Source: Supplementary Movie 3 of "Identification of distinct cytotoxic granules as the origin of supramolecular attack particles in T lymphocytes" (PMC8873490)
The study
The authors study cytotoxic granules of mouse cytotoxic T lymphocytes (CTLs), which carry killing proteins such as granzyme B (GzmB). GzmB can be released in soluble form or in supramolecular attack particles (SMAPs), which have a core of cytotoxic proteins and a glycoprotein shell. They ask how granules relate to these two forms.

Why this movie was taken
To watch granule secretion live at the contact made by a CTL on a supported lipid bilayer carrying ICAM-1 and anti-CD3, which induces an immunological synapse. The CTL is from a GzmB-mTFP knock-in mouse. Green is GzmB-mTFP; magenta is wheat germ agglutinin-Alexa647 (WGA), taken up by the cell beforehand for about 90 min, which binds glycoproteins and is used to label SMAPs; overlap looks white. Single merged panel, TIRF microscopy, so only signal close to the bilayer is seen. Recorded at 5 Hz at about 20 °C; no clock is printed, and the file appears to repeat frames. Scale bar 1 µm.

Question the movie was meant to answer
What happens over time to the green and magenta signals of individual granules at the contact with the bilayer?

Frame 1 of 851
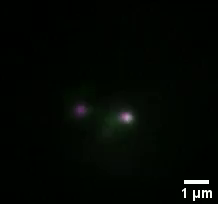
A cytotoxic T lymphocyte kills by delivering its granules to the synapse it forms with a target. Here the bilayer stands in for the target: anti-CD3 triggers the T cell receptor and ICAM-1 engages LFA-1. In CTLs generally, this signalling draws the centrosome and its granules toward the contact, where SNARE-driven fusion opens them to the cleft. Soluble granzyme B should then diffuse away within a second or so, whereas a SMAP, with its glycoprotein shell, could remain as a compact particle. Pairing GzmB-mTFP with WGA asks which granules carry which cargo, and whether the two signals leave together, separately or not at all.

At this moment the CTL holds two compact structures within the evanescent field, about 2 µm apart. One carries strong GzmB and WGA together, so it is a granule with both granzyme and glycoprotein, a candidate SMAP carrier. The other is dimmer and mostly WGA; it may be a granzyme-poor granule, an endocytic compartment that took up the lectin, or a particle already released. The faint, diffuse GzmB beside the double-positive granule probably comes from granules deeper in the cell. No spreading cloud marks a fusion, but one frame cannot show whether either structure is docked, moving or already secreted.

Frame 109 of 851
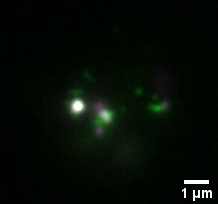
The CTL is bringing more granules into the thin layer next to the bilayer, as expected if synaptic signalling is drawing them to the membrane. The initially WGA-dominated structure stays almost in place and brightens steadily, WGA first and then GzmB, until both are very strong. This corrects the earlier suggestion that it was granzyme-poor or already released: it is more likely a granule carrying both cargoes that sank toward the membrane. GzmB may lag because shorter-wavelength excitation usually reaches less deep in TIRF.

The other double-positive granule moves about 0.8 µm toward it, and its signal resolves into adjoining GzmB-rich and WGA-rich parts, probably several clustered compartments rather than one granule splitting. Small GzmB-positive, WGA-poor puncta also appear around them, and a GzmB-rich structure with WGA at one end arrives on the far side, hinting at granules of differing composition.

I see no abrupt GzmB loss or spreading cloud, so this looks like recruitment and perhaps docking, with secretion not yet shown.

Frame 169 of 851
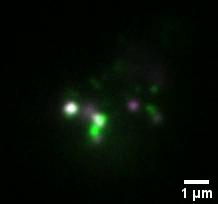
The CTL is still delivering granules to the contact rather than visibly emptying them. In the central cluster, the GzmB-rich, WGA-poor compartment brightens steadily until it rivals its double-positive neighbour, whose GzmB also rises, while the flanking WGA-rich compartments weaken. The slow, local gain suggests these GzmB carriers are settling closer to the membrane; a fusion pore neutralising the acidic lumen could also brighten mTFP, but that should be abrupt, and mTFP is fairly acid-resistant.

A new WGA-positive, GzmB-poor structure emerges in place between the cluster and the far pair, then strengthens over the last third of the interval. Because the first bright granule also showed WGA before GzmB, its composition should not be judged yet.

That bright granule keeps both signals, dimming only slightly, and shifts about 0.3 µm in step with the cluster, probably through movement of the cell or a shared cytoskeleton. The far pair's WGA-positive end swings around its GzmB-rich part, so the two seem linked but not rigidly anchored. I see no spreading GzmB cloud.

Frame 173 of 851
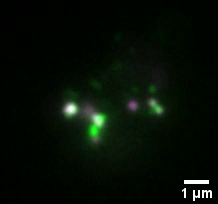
The CTL now gives its first convincing sign of secretion: a diffuse GzmB haze, about 3 µm wide, appears abruptly over the far half of the contact and is almost gone by the next recorded image, roughly 0.2 s later. That is how soluble granzyme should behave when a fusion pore opens and it diffuses through the cleft. WGA shows no matching cloud, and the central granules do not brighten with it, which argues against an illumination flicker.

The far pair is very probably the source, because the haze is brightest immediately around it. The pair rearranges at the same moment, and over two images its WGA rises about fourfold and its GzmB more than doubles, so both parts now carry both cargoes. Movement closer to the membrane, compartments sliding over one another or, for GzmB, neutralisation of an opened lumen could each contribute to that gain. What remains could be SMAP-like material or unfused granules. The neighbouring WGA-rich granule keeps its own signals nearly unchanged and only looks paler beneath the haze, so it is an unlikely source. The central cluster and the first bright granule keep their cargo.

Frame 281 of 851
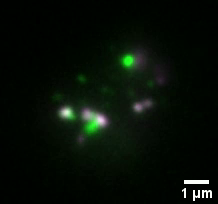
The CTL brings in a different kind of granule and probably makes two small releases elsewhere. A bright, round GzmB carrier with little WGA enters within about 0.4 s, away from the other granules, moves about 1 µm toward them, dims, then brightens again as it backs away. Recovery without a cloud around it points to movement in depth before stable docking, and its cargo supports granules of differing composition. The faint WGA later beside it looks like a separate structure.

Midway, the far pair draws together into one compact, WGA-dominated body. Its WGA more than doubles within one image while its total GzmB hardly changes, and a very faint GzmB haze covers the contact for that image only. About 0.6 s later the central double-positive compartment does much the same: another faint haze, a brief GzmB dip, and WGA that doubles and stays high. Rearrangement or approach alone should not spread GzmB through the cleft, so small fusions that let out a little soluble GzmB and bring glycoprotein-bearing cargo closer to the bilayer are likelier, although the hazes are too faint to place precisely.

The first bright granule now shows a GzmB-rich neighbour.

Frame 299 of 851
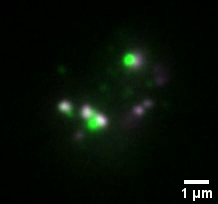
The CTL is still positioning granules at the contact, and none visibly empties. The isolated GzmB-rich granule barely moves and keeps its brightness, so after its earlier excursion it now looks tethered or docked. The WGA structure beside it brightens and draws against its flank while GzmB stays concentrated in the round granule, which favours two touching compartments over mixed contents. A tight attachment between them remains a guess.

In the central cluster, the GzmB-rich compartment becomes rounder and presses against its neighbours, whose signal shifts from WGA-dominated toward mixed. Overlap of compartments, or movement closer to the membrane, could explain that without fusion.

A small GzmB-positive vesicle travels steadily almost 1 µm outward, dimming as it goes. At 5 Hz with each image shown twice, its speed is about 0.5 µm/s, suggesting microtubule motor transport rather than diffusion. The far WGA-rich remnants persist as compact particles, and a faint, broad WGA patch emerges beside them, probably a compartment still deep in the cell.

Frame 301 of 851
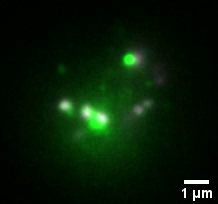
The CTL now secretes soluble GzmB, and this time the source can be placed at the central cluster. Within one recorded image, about 0.2 s at most, a GzmB cloud appears that is brightest around the cluster's GzmB-rich compartment and fades over roughly 2–3 µm. That fits a fusion pore opening and unbound protein diffusing through the cleft. WGA forms no matching cloud, and the isolated GzmB-rich granule stays unchanged, so a general rise in illumination is unlikely.

The GzmB-rich compartment broadens beneath its WGA-bearing neighbour but stays bright, probably because it is caught mid-release or its lumen has just been neutralised. Fusion of an unresolved granule beside it is also possible. Both flanking WGA-positive structures remain compact, so their cargo has not visibly dispersed.

The distant WGA-rich remnants look paler, as expected if the cloud overlies them.

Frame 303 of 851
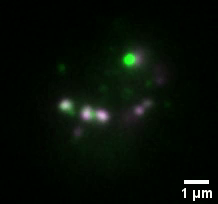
The CTL has now emptied the GzmB-rich compartment of the central cluster: by the next recorded image, about 0.2 s later, both that compartment and its cloud have almost gone. Losing the source together with the cloud strongly favours full release through a fusion pore over withdrawal into the cell, so its broad, bright appearance in the previous image was most likely the granule caught mid-release. Clearance over micrometres in a fraction of a second suits free protein diffusing out of the cleft. The isolated GzmB-rich granule keeps its brightness, so fusion was local to one site.

The two flanking structures remain compact and nearly in place, now more WGA-dominated but still with some GzmB. Much of their earlier GzmB was therefore probably overlap from the compartment and cloud. They could be separate unfused granules, or SMAP-like particles left by a shared granule that lost its soluble fraction; persistence alone cannot decide. A small GzmB spot between them may be residual cargo or another vesicle.

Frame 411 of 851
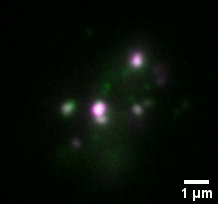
The CTL loses the cargo of the isolated GzmB-rich granule: after about 14 s at the contact, it vanishes within one image early in the interval, while its WGA-positive neighbour stays in place. In human CTLs, loss in a single image rather than gradual dimming, together with a local cloud, separated fusion from retreat (PMC4546685). I see the abrupt loss but no cloud, so release is likely yet rapid retreat remains possible. The WGA structure was already there and then gains GzmB, which suggests a separate double-positive granule approaching.

About 1 s later the central cluster releases GzmB. A weak cloud, centred on the flanking structure nearer the first bright granule, lasts about one image. Over the next second the residual GzmB spot disappears and that structure loses roughly half its GzmB while its WGA holds steady. Soluble GzmB leaving and glycoprotein-bound cargo staying would fit a SMAP, though overlap with the emptied spot could account for much of the loss. The flanking structures then swing around each other, and one becomes very bright in WGA and then GzmB, so a new granule joined it or a remnant drew closer.

Small GzmB-rich vesicles come and go beside the first bright granule, which dims but keeps both cargoes.

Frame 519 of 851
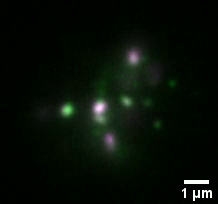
The CTL spends most of this interval recruiting and rearranging granules, with one probable small release. Beyond the central cluster, a broad haze persists for seconds, then a WGA-rich spot condenses within it, gains GzmB and moves roughly 0.7 µm toward the cluster. This haze outlasts the release clouds, so it more likely marks granules settling in from depth than cargo spreading in the cleft.

A GzmB-rich cap builds up on the central double-positive compartment and then vanishes within one image, late in the interval, as a very faint GzmB haze covers the contact for that image only. The compartment's WGA does not change. A small GzmB carrier emptying beside it is the simplest reading, though the haze is too faint to place.

The granule on the near flank brightens in both signals, fades over about 2 s, then recovers, ending richer in GzmB. Loss and recovery together point mainly to movement in depth, since fusion should empty a granule for good. The granule on the opposite flank moves about 0.6 µm inward as its GzmB share rises, and small GzmB-rich vesicles appear farther out.

A faint, isolated WGA particle fades gradually and disappears. Withdrawal or detachment could explain this, so it gives no support for a SMAP stably deposited there.

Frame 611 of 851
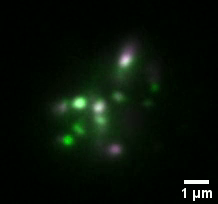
The CTL is still gathering granules, with no release cloud seen. The GzmB-rich granule on the near flank moves steadily about 0.6 µm toward the central double-positive compartment, brightening as it goes, and a WGA-bearing structure strengthens behind it. Granules on the opposite side also shift inward, mostly late, while the central compartment hardly moves. This convergence could reflect minus-end transport toward a centrosome docked nearby, but the WGA-rich granule beyond the cluster moves outward about 0.4 µm, so not all are drawn in. That mobility also argues against it being a SMAP fixed to the bilayer.

Late in the interval, two bright GzmB puncta with almost no WGA appear separately on the near side, adding to the evidence for GzmB carriers that lack WGA-labelled glycoprotein.

The central compartment loses WGA dominance gradually and becomes mixed, and the far double-positive structure brightens with GzmB toward the cluster and WGA at its outer end. Overlapping compartments changing depth explain both better than fusion, which should empty GzmB abruptly.

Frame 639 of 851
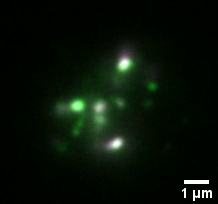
The CTL is bringing two double-positive granules closer to the membrane, with no release cloud seen. The WGA-rich granule beyond the cluster changes little at first, then WGA and GzmB climb together, WGA about 2.5-fold and GzmB about threefold by the end, as it shifts about 0.3 µm. Its GzmB-poor look therefore probably reflected depth, since shorter-wavelength excitation usually reaches less far, and it is more likely an intact granule than a deposited SMAP. WGA-Alexa647 is largely pH-insensitive, so the joint rise favours approach over lumen neutralisation. The far double-positive granule also gains GzmB as it edges toward the cluster.

One GzmB-rich, WGA-poor punctum on the near side drifts about 0.3 µm outward and fades gradually, which suggests withdrawal rather than fusion. Its neighbour stretches into a thin, dimmer strand, perhaps a tubule or vesicles lined up along a microtubule. The central granules barely change, consistent with tethering.

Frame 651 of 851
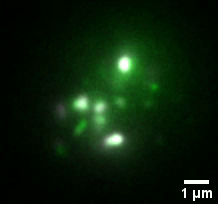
The CTL now secretes GzmB twice in quick succession, about 1 s apart. First a GzmB haze spreads over most of the contact, without a clear centre, and largely clears by the next recorded image. In that same image the near-flank GzmB-rich granule gains about a quarter in WGA, and it then loses its GzmB dominance but stays compact and mixed. Release of some soluble GzmB there fits, but the added WGA means the change is not GzmB loss alone: an opened granule may have been drawn closer to the bilayer, or a WGA-bearing compartment may have slid in.

The far double-positive granule then opens abruptly, surrounded by a much stronger cloud that fades over several micrometres. The granule itself brightens and rounds, and its WGA-rich outer end merges into it, probably because it is caught mid-release. WGA rises at the granule but spreads into no cloud, so soluble GzmB appears to escape while glycoprotein-bound material stays put. Whether a SMAP remains depends on what persists once the cloud clears. The central granules look greater in GzmB mainly because the cloud overlies them.

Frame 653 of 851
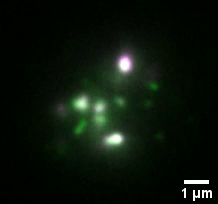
The CTL has finished this burst of soluble GzmB: the cloud clears within one recorded image, about 0.2 s, but its source granule remains. Unlike the earlier compartment that emptied completely, this one stays compact and in place with strong WGA and GzmB. The fusion pore therefore seems to have let free GzmB diffuse out of the cleft while a glycoprotein-associated fraction stayed behind, as expected if a SMAP resists dispersal.

WGA now dominates its outer rim, mainly because WGA increased: across the fusion the granule's WGA rises by at least half, while its GzmB returns to about its level before the cloud. Cargo brought closer to the bilayer would raise both signals, so a loss of soluble GzmB could be hidden by that gain. Both signals look saturated at the centre, so the amount of GzmB retained cannot be judged. A pore that resealed, or an unfused neighbouring granule, could also leave this remnant; persistence or detachment will help decide.

The other granules keep their cargo and regain their earlier balance, confirming that the cloud overlay them.

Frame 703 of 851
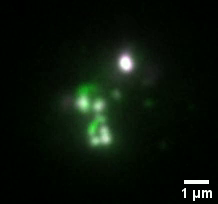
The CTL regroups its granules after the burst, with no new release cloud seen. The remnant of the last fusion stays compact, bright and in place, its WGA-dominated rim only slightly weaker. Persistence for about 5 s, if each image is shown twice, fits a SMAP held at the contact, but a resealed or unfused granule would look the same.

The other very bright double-positive structure moves about 0.5 µm toward the central granules, dims, and resolves into at least two double-positive compartments with a curved, GzmB-rich, WGA-poor carrier alongside. This corrects my reading of it as a single granule: it was more likely a tight cluster, now loosening.

The GzmB-rich strand vanishes early, and a WGA-poor arc of GzmB builds up against the opposite side of the near-flank granule, possibly the same carrier relocated. Its slow growth and lack of spread argue against secretion. A small GzmB vesicle beyond the centre, still at first, appears to run outward as it fades, suggesting motor-driven transport.

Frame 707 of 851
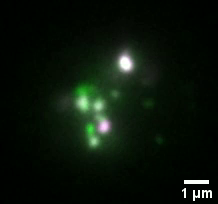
The CTL fuses a double-positive compartment of the loosened cluster, and its two cargoes part at one site. A GzmB cloud appears abruptly, strongest around the paired compartments opposite the GzmB-rich arc, which swell and turn GzmB-rich. By the next recorded image, about 0.2 s later, the cloud has largely gone, leaving one compact, round, WGA-dominated particle with some GzmB.

Soluble GzmB probably diffused away while glycoprotein-bound material, a likely SMAP, stayed at the opening, implying one granule carried both forms. The particle's stronger WGA probably reflects approach to the bilayer or cargo gathering into one spot. It lies where the inner compartment was, and the outer one is gone, so a single elongated granule may have rounded up, or one may have emptied and another moved in.

The GzmB-rich arc shortens but survives, so it is not the sole source. The previous fusion's remnant stays put, still consistent with a retained SMAP.

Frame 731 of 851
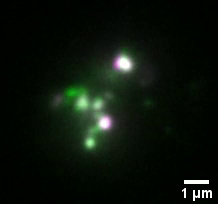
The CTL keeps the WGA-dominated particle from the last fusion at the contact, but over roughly 2.4 s (if each image is shown twice) the particle gains signal instead of dispersing. WGA strengthens first, then GzmB rises until the centre shows both strongly, while the particle shifts only about 0.15 µm. Retention fits a SMAP, but regaining GzmB after release is not what a passive deposit should do. Movement closer to the bilayer is likelier, so an unfused or resealed granule is now a stronger alternative.

The GzmB-rich arc beside it fades, then reappears as a thin strand between the particle and the neighbouring granule, probably a tubular carrier that reoriented. The other WGA-poor carrier extends outward, without a cloud.

At the end, the earlier fusion's remnant abruptly shows a WGA-rich flank beside its double-positive core. Two compartments separating would fit, weakening its reading as one SMAP, though rapid movement between channel exposures could mimic this.

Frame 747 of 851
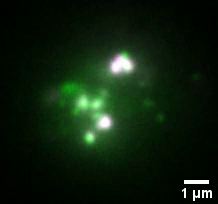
The CTL releases soluble GzmB twice here. First, at the earlier fusion's remnant, a GzmB cloud centred on it appears within one image, just after the WGA-rich flank emerged. The remnant's WGA rises by about a third in that image and stays high, its GzmB also increases, and the flank turns WGA-dominated again as the cloud fades. A second double-positive granule therefore probably fused beside the first, losing soluble GzmB while glycoprotein-bound cargo stayed compact. Two bright lobes then persist for about 1.4 s (if each image is shown twice), ruling out movement between channel exposures and making a single SMAP unlikely; two SMAPs, or separate granules, remain possible.

A stronger, broader haze then spreads over most of the contact. In the same image the WGA-poor strand joining the WGA-dominated particle to its near-side neighbour, which had thickened, vanishes, and the neighbour jumps about 0.2 µm toward the particle. Fusion of a GzmB-only tubule or vesicle row would fit, but the haze is brighter beside the particle than beside the strand, and the particle's WGA edges up, so the particle may be the source and the strand may only have retracted. WGA forms no matching cloud; the particle's paler rim probably reflects overlying GzmB.

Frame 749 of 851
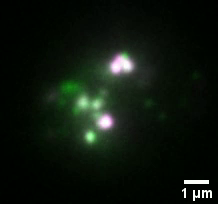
The CTL has cleared this pulse of soluble GzmB: the haze collapses within one recorded image, about 0.2 s, as free protein escaping from the cleft should, while all the compact granules remain. The near-side neighbour keeps its GzmB and the strand does not return, so release from the strand remains plausible.

The WGA-dominated particle is at least as good a candidate source. Losing an overlying cloud would restore its WGA-rich rim, but the particle's own WGA has also risen by about 14% across the pulse, mostly at the rim, while rim GzmB stays level and the particle shifts only about 0.05 µm. The same sequence followed the cloud that first revealed it. A granule that had kept or regained soluble GzmB could have released more while its glycoprotein-bound cargo settled against the bilayer. Saturation hides how much GzmB the particle retains.

The two-lobed remnant also returns to stronger WGA dominance on one side without dispersing. That fits loss of the overlying haze, and both lobes could still be SMAPs or intact granules.

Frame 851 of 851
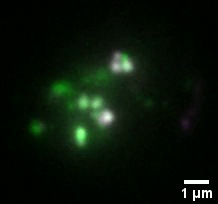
The CTL keeps both WGA-rich release remnants at the contact for about 10 s (if each image is shown twice) while recruiting more GzmB carriers, with no new cloud seen. WGA fades gradually everywhere, so Alexa647 bleaching contributes, but unevenly: the two-lobed remnant loses over 40%, the compact particle over a quarter and the central pair under a fifth. Faster bleaching nearest the bilayer could explain that, but slow retreat or some loss of WGA-bearing material from the remnants cannot be excluded. With less saturation, the compact particle still shows GzmB with WGA, as a SMAP would, though its 0.2 µm shift leaves an unfused or resealed granule possible. The two-lobed remnant resolves into at least three parts, two WGA-rich and one GzmB-rich, so it is a cluster.

The near-side granule dims, then regains GzmB and elongates late, suggesting approach or a joining carrier. Farther out, a granule with a WGA-positive flank settles in. A GzmB patch persists for seconds beside the cluster, so it is probably deep carriers, not secretion.

Overall, GzmB disperses in brief clouds while WGA-bearing cargo stays compact, consistent with separate soluble and particulate forms.

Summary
The CTL brings granules to the anti-CD3/ICAM-1 contact, holds them there and opens some of them. Times assume 5 Hz with each image shown twice, so the movie lasts about 85 s. For the first 17 s, granules mainly settle toward the membrane, sometimes showing WGA before GzmB, probably as they approach from depth. A GzmB haze at about 17 s (frame 171), brightest around the far pair, marks the first likely secretion, and two very faint hazes follow at about 22–23 s (frames 223 and 229). At about 30 s (frames 301–303), a GzmB-rich, WGA-poor compartment empties with a cloud that clears in about 0.2 s. At about 34 s another GzmB-rich granule vanishes in one image without a visible cloud, and about 1 s later the central cluster makes a weak release (frame 353).

Recruitment and rearrangement then dominate for about 29 s, interrupted by one faint haze (frame 495). Clouds return at about 64 and 65 s (frames 641 and 651), 70 s (frame 705), 73 s (frame 733) and 75 s (frame 747). WGA-rich bodies remain after some of these and persist to the end, while new GzmB carriers arrive. Soluble GzmB thus leaves by rapid diffusion, whereas glycoprotein-associated cargo stays compact.

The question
The movie answers this partly. GzmB appears in brief clouds, whereas WGA forms no matching cloud. The GzmB-rich, WGA-poor compartment loses its GzmB almost completely (frames 299–303), as expected for soluble release. Double-positive sites release a GzmB cloud yet keep compact WGA and some GzmB, and their WGA often steps up at the same moment (frames 171, 651 and 733), as expected if glycoprotein-bound cargo stays and comes closer to the bilayer. Later work with CTLs from this mouse also saw both diffusive release and release with particle deposition (PMC13035909). The mTFP is efficiently cleaved from GzmB inside granules of this mouse (PMC7375811), so the clouds report soluble granule content, not necessarily intact GzmB-mTFP. The movie does not prove that the remnants are SMAPs outside the cell: they shift, the particle from frame 707 brightens afterward, and resealed or unfused granules could look alike. Overlap, saturation and unknown depth also limit assignment of each cloud.

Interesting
Release is uneven: after about 29 s with only one faint haze, five clouds occur within about 11 s (frames 641–747). A calcium rise, or one fusion promoting the next, could synchronise granules. Confidence is low, because so few events could cluster by chance and short clouds could be missed. Simultaneous calcium imaging and event statistics across many cells would test it.

Several GzmB hazes coincide with a lasting rise in WGA at one granule, from about a quarter to fourfold (frames 171, 223, 229, 641, 651 and 733). An opened granule may flatten into the membrane, its particles may move into the brighter part of the evanescent field, or crowded WGA may become less quenched. Confidence in the rise is high, in its cause low. A granule-membrane pH reporter would show whether each rise follows pore opening, and two-angle TIRF would measure depth.

Some GzmB carriers with little WGA form arcs or strands, and one strand disappears as a haze spreads (frame 747), although that haze is brighter beside the neighbouring particle. The far remnant resolves into at least three parts, two WGA-rich and one GzmB-rich (frame 851), after two clouds at that site. One granule might hold several particles, or separate granules may cluster. Confidence is low for both. Correlative electron microscopy would show tubules and particles, a membrane-impermeant anti-GzmB antibody would mark exposed particles, and removing the cell would show what stays on the bilayer.

